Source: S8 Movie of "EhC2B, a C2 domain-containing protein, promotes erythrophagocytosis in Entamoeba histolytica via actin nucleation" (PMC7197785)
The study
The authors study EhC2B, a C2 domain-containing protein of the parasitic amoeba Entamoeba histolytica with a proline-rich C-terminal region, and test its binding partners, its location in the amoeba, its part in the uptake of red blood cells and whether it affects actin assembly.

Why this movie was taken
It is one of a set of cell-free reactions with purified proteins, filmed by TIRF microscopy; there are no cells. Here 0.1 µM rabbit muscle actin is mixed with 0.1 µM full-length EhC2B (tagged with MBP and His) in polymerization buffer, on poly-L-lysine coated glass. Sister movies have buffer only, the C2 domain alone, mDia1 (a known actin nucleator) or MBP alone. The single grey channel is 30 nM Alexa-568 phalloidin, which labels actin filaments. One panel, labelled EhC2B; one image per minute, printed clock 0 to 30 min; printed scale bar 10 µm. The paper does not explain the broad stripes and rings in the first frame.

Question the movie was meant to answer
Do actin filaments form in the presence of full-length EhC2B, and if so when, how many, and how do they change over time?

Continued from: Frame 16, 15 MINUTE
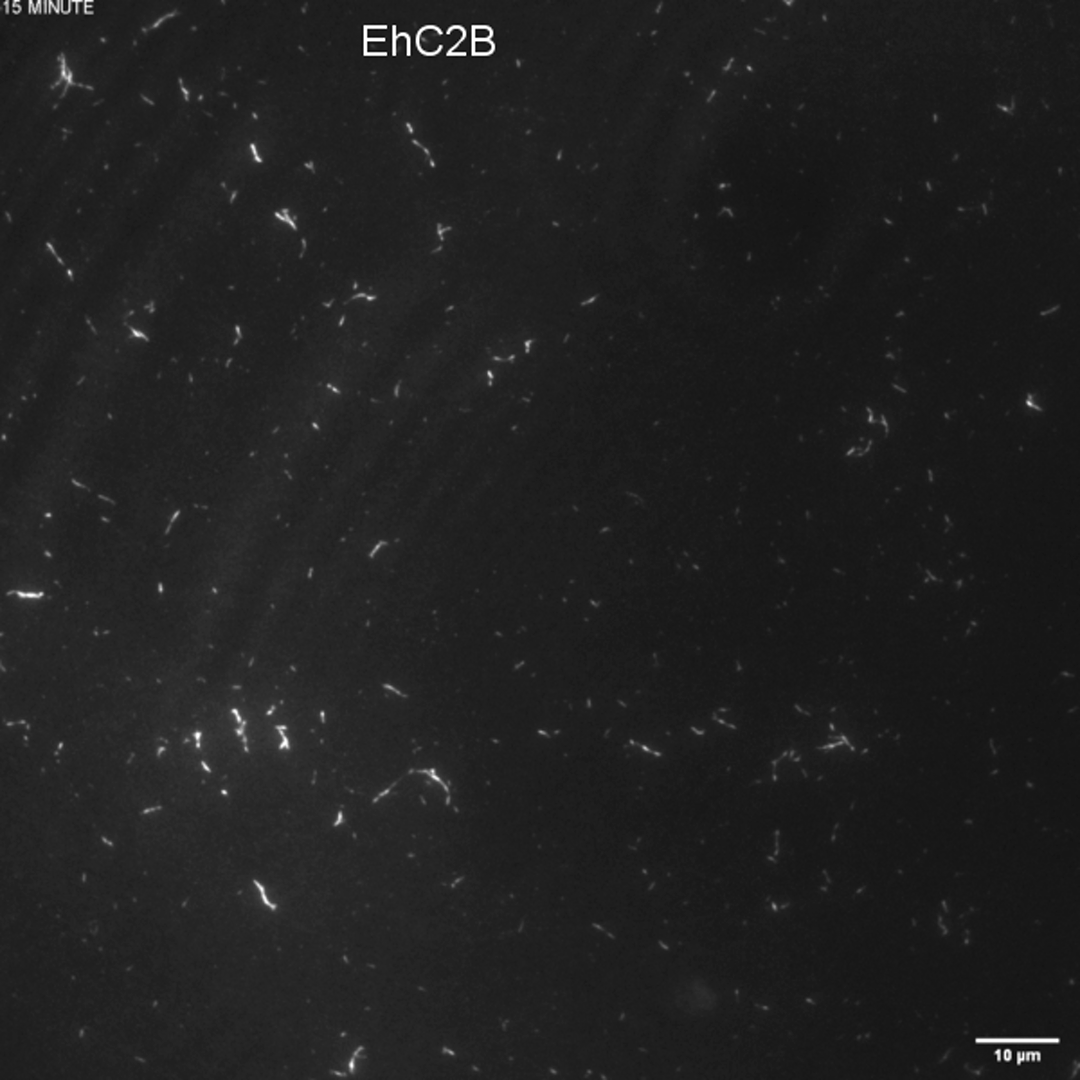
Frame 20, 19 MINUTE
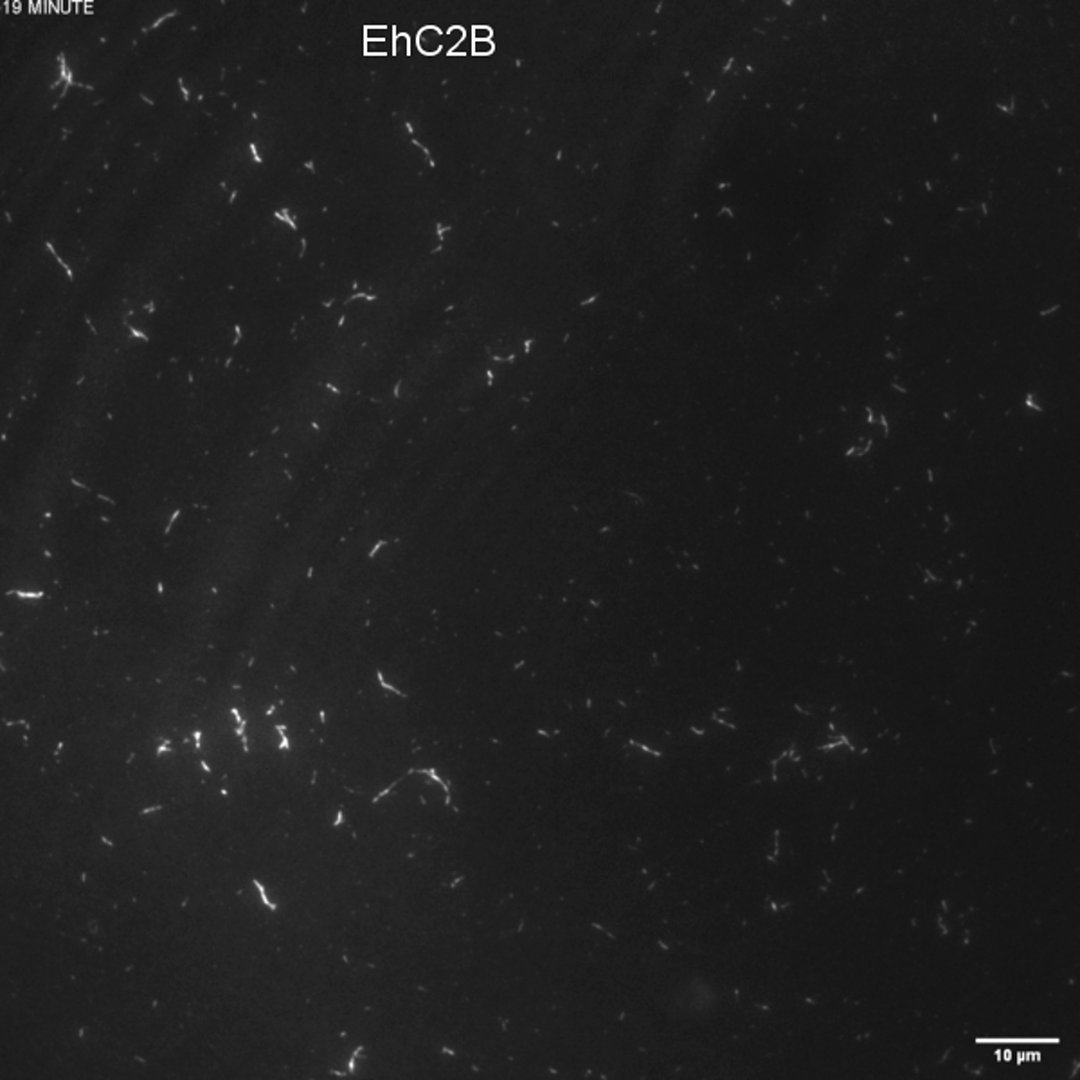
Delivery of actin to the glass has nearly stopped, and the few changes, all by 16 minutes, are again additions to filaments already attached. A straight thread about 3 µm long, above the arch, gains a bent arm of roughly 1.5–2 µm at one end. That is several times what subunit addition could supply in a minute, and the kink suggests that a second short filament landed against the end or annealed to it. A small group beside the bright clumps also brightens, probably through another piece joining. The gap in a two-part thread elsewhere fills within the same minute, too abruptly for growth, so a small piece probably landed there or a loose stretch settled.

From 17 minutes little else changes, so assembled filaments in solution may be running low, although earlier lulls ended in bursts. Rods attached since 2 minutes still keep their length, as expected if free monomer is near or below the critical concentration. Sustained EhC2B-driven nucleation should keep adding new filaments, and none is evident here, though the sparse starting actin could also be limiting.

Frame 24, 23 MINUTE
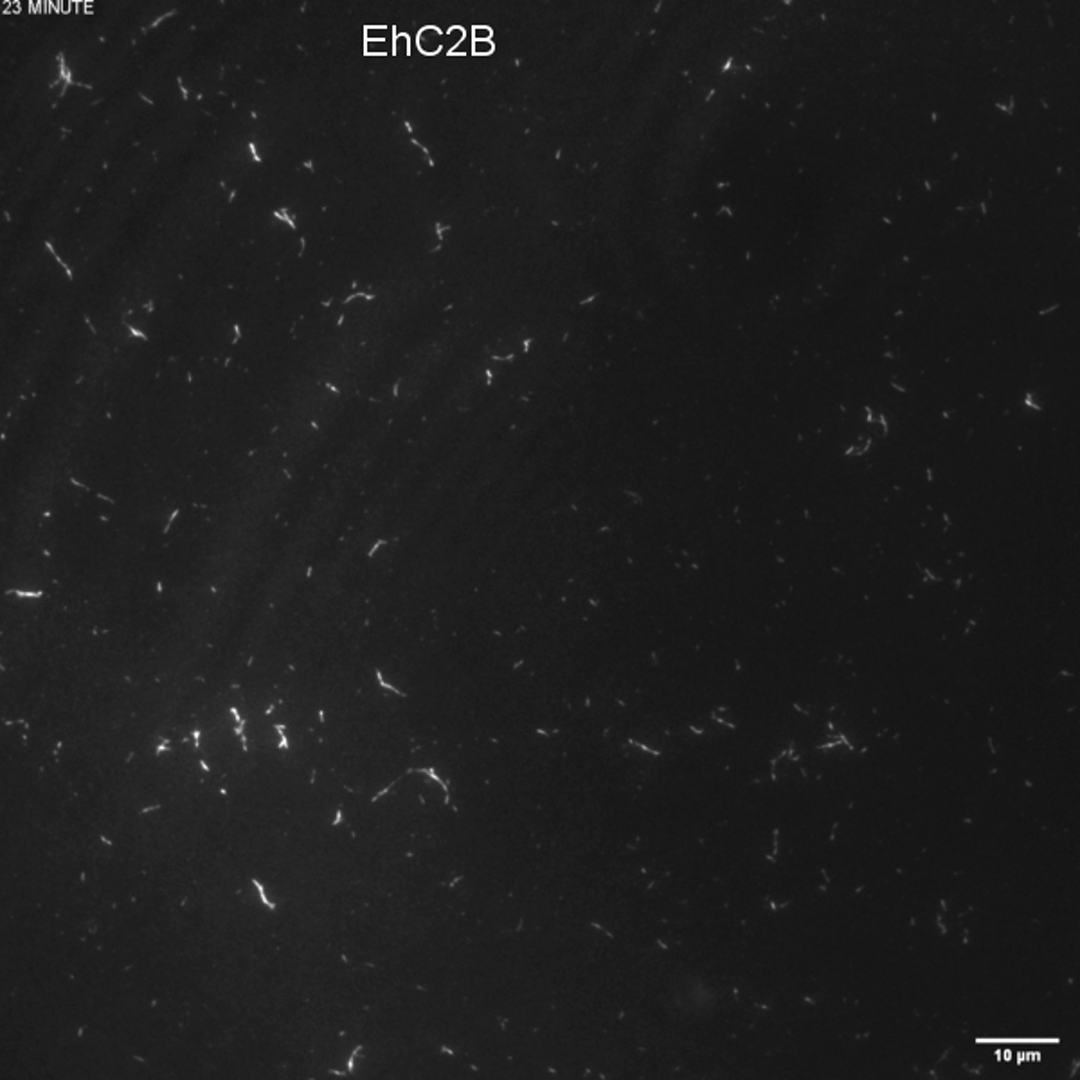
The system has almost come to rest: attached actin filaments neither lengthen, shorten nor leave, and delivery from solution has nearly ceased. The one clear change is at a small pair of threads in the upper part of the field, where one piece brightens abruptly by 20 minutes and stays bright, and a faint strand now links it to its neighbour. Another short filament probably landed across them, or a loose one settled closer to the glass. The arch and the bright clumps keep their shape.

This is the longest lull so far, so assembled filaments may be running low in solution, although earlier lulls ended in bursts. The lack of growth fits free monomer near or below the critical concentration, or hindered ends; the lack of shortening fits stabilisation by phalloidin and attachment to poly-L-lysine. Filaments all dim by about a tenth around 19–20 minutes without changing shape, in one step rather than steadily, so this is probably a small focus or illumination change, not filament loss. If EhC2B nucleates actin, this late phase shows no continuing activity, but the starting actin may be too scarce to reveal it.

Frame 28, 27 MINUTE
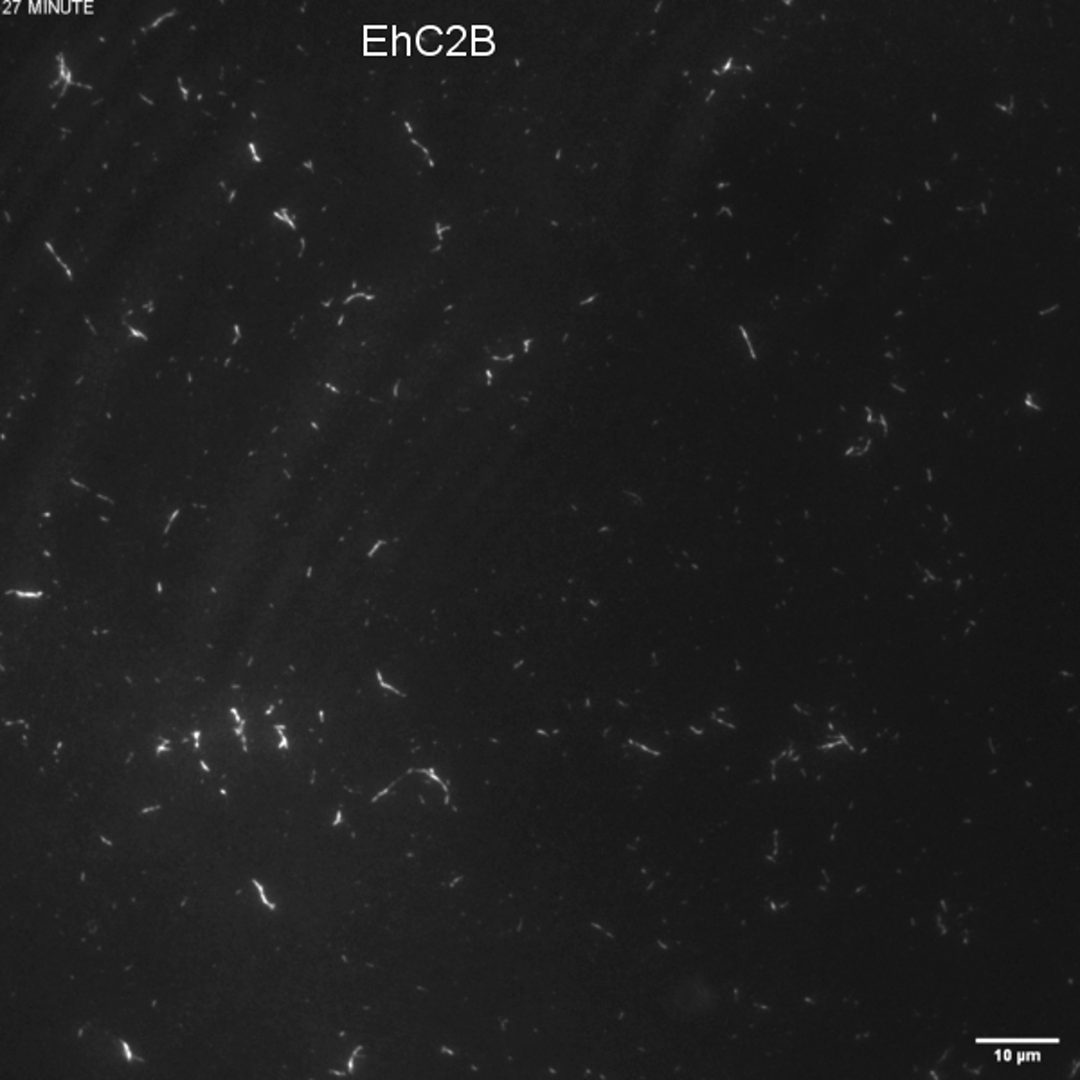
Filaments assembled in solution are still reaching the glass after the long lull. A straight filament about 4 µm long appears whole by 25 minutes on nearly empty glass, and a brighter one of about 2–3 µm lands beside a short older piece near the lower left edge by 27. Growing the first within a minute would take roughly twenty times the fastest elongation expected, and afterwards its length changes by no more than about 0.3 µm.

Unlike the long rods seen at 2 minutes, a 4 µm filament this late could have grown in solution since mixing, but only if phalloidin blocked most subunit loss and monomer stayed available; it could equally have been carried over or annealed from shorter ones. The rest of the attached actin is unchanged, still probably held by phalloidin and poly-L-lysine, and recovers part of its earlier brightness, so the dimming was not permanent loss of dye or filaments. Two isolated landings do not show new nucleation by EhC2B.

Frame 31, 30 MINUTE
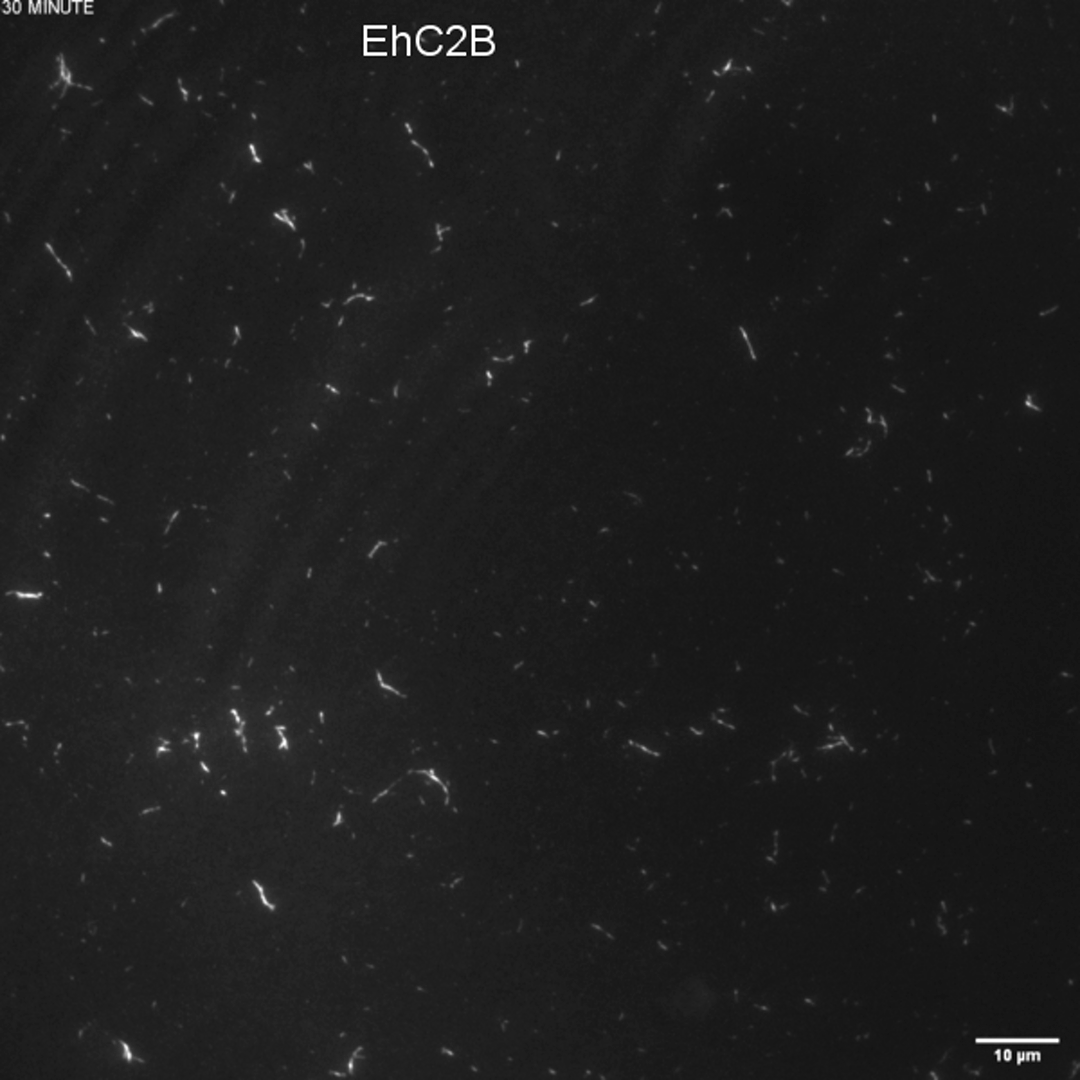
The attached actin shows no clear change over these last three minutes: filaments neither visibly lengthen, shorten nor leave, no new one clearly lands, and the arch and bright clumps keep their shape. The 4 µm filament that landed by 25 minutes also stays about the same length, so recent arrivals stall as the early rods did. That fits free monomer near or below the critical concentration, and needs no capping. The slight dimming is probably another small focus change, since an earlier one partly reversed.

Over the whole half hour, filaments were present from the start, and most of the roughly 340 pieces now attached became visible in the first 5–6 minutes, many of them short and brightening gradually; later additions were fewer, often longer, and came whole in bursts. Length hardly changed. Counted the same way, single fields of the buffer, C2-alone and MBP reactions end with only about 65–85 pieces, while mDia1 reaches about 400. This favours EhC2B promoting nucleation, although capture of filaments at the glass or their fragmentation could also raise the number, and the fields may not be displayed alike.

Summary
Purified actin should form few filaments at 0.1 µM unless something stabilises seeds, and phalloidin should protect those that form. Here a few filaments, mostly 1–3 µm long, were visible at 0 minutes through heavy haze. Over the next 5–6 minutes most of the final pieces appeared, the majority about 1 µm or less and many brightening gradually at constant length; falling haze and fuller labelling explain part of this gain, not all. Bright rods and tangles up to about 6 µm instead appeared whole within a minute, faster than the 0.2 µm per minute that growth could supply at most, so they probably assembled in solution and then stuck to poly-L-lysine. After 7 minutes such landings came in bursts, notably at 9–11 minutes. From about 12 minutes pieces mostly joined attached filaments, building an arch roughly 10 µm across. Delivery almost stopped after 16 minutes, but a 4 µm filament landed by 25 and a bright, shorter one by 27. Attached filaments showed little sustained growth, shortening or loss, as expected near the critical concentration with phalloidin and the surface stabilising them.

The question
Largely answered for number, only partly for cause. With full-length EhC2B, detectable actin pieces rise from under 20 at 0 minutes to about 80 at 1, 190 at 3, 300 at 5 and 340–360 from 11 to 30; many are too small to separate from fragments or aggregates. Length hardly changes. By the same count, the buffer, C2-alone and MBP fields hold about 35–60 pieces at 5 minutes and 65–85 at 30, whereas mDia1 gives nearly 400 at 5 and about 410 at 11. EhC2B therefore resembles the known nucleator in number, and the C2 domain or MBP alone does not. These are single fields whose display scaling may differ. The movie does not show when or where filaments nucleated, and stronger capture at the glass or fragmentation by EhC2B could also raise the count.

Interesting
1. Attached filaments stall: rods present at 2 minutes are about the same length at 30. I am confident of the stall. EhC2B capping is not needed to explain it, because 0.1 µM actin is near the barbed-end critical concentration of about 0.12–0.15 µM (PMC4375888), and typical filament length also stays constant in the buffer and mDia1 movies. Adding actin of a second colour at a higher concentration, with and without EhC2B, on a passivated surface would show whether the ends can grow.

2. Short pieces brighten over several minutes early on, whereas most filaments landing after 9 minutes arrive at nearly full strength. Slow phalloidin labelling, growth below the resolution limit and staggered landing could each contribute; confidence in the difference is high, in its cause low. Directly labelled actin without phalloidin, imaged every few seconds, would separate them.

3. Filaments gather into bright clumps and the arch. EhC2B might bundle actin, but clumps also form in buffer and tangles with MBP, so confidence is low. Low-speed sedimentation and electron microscopy of reactions without the coating, comparing full-length, C2-alone and tail-deleted proteins, would test it.

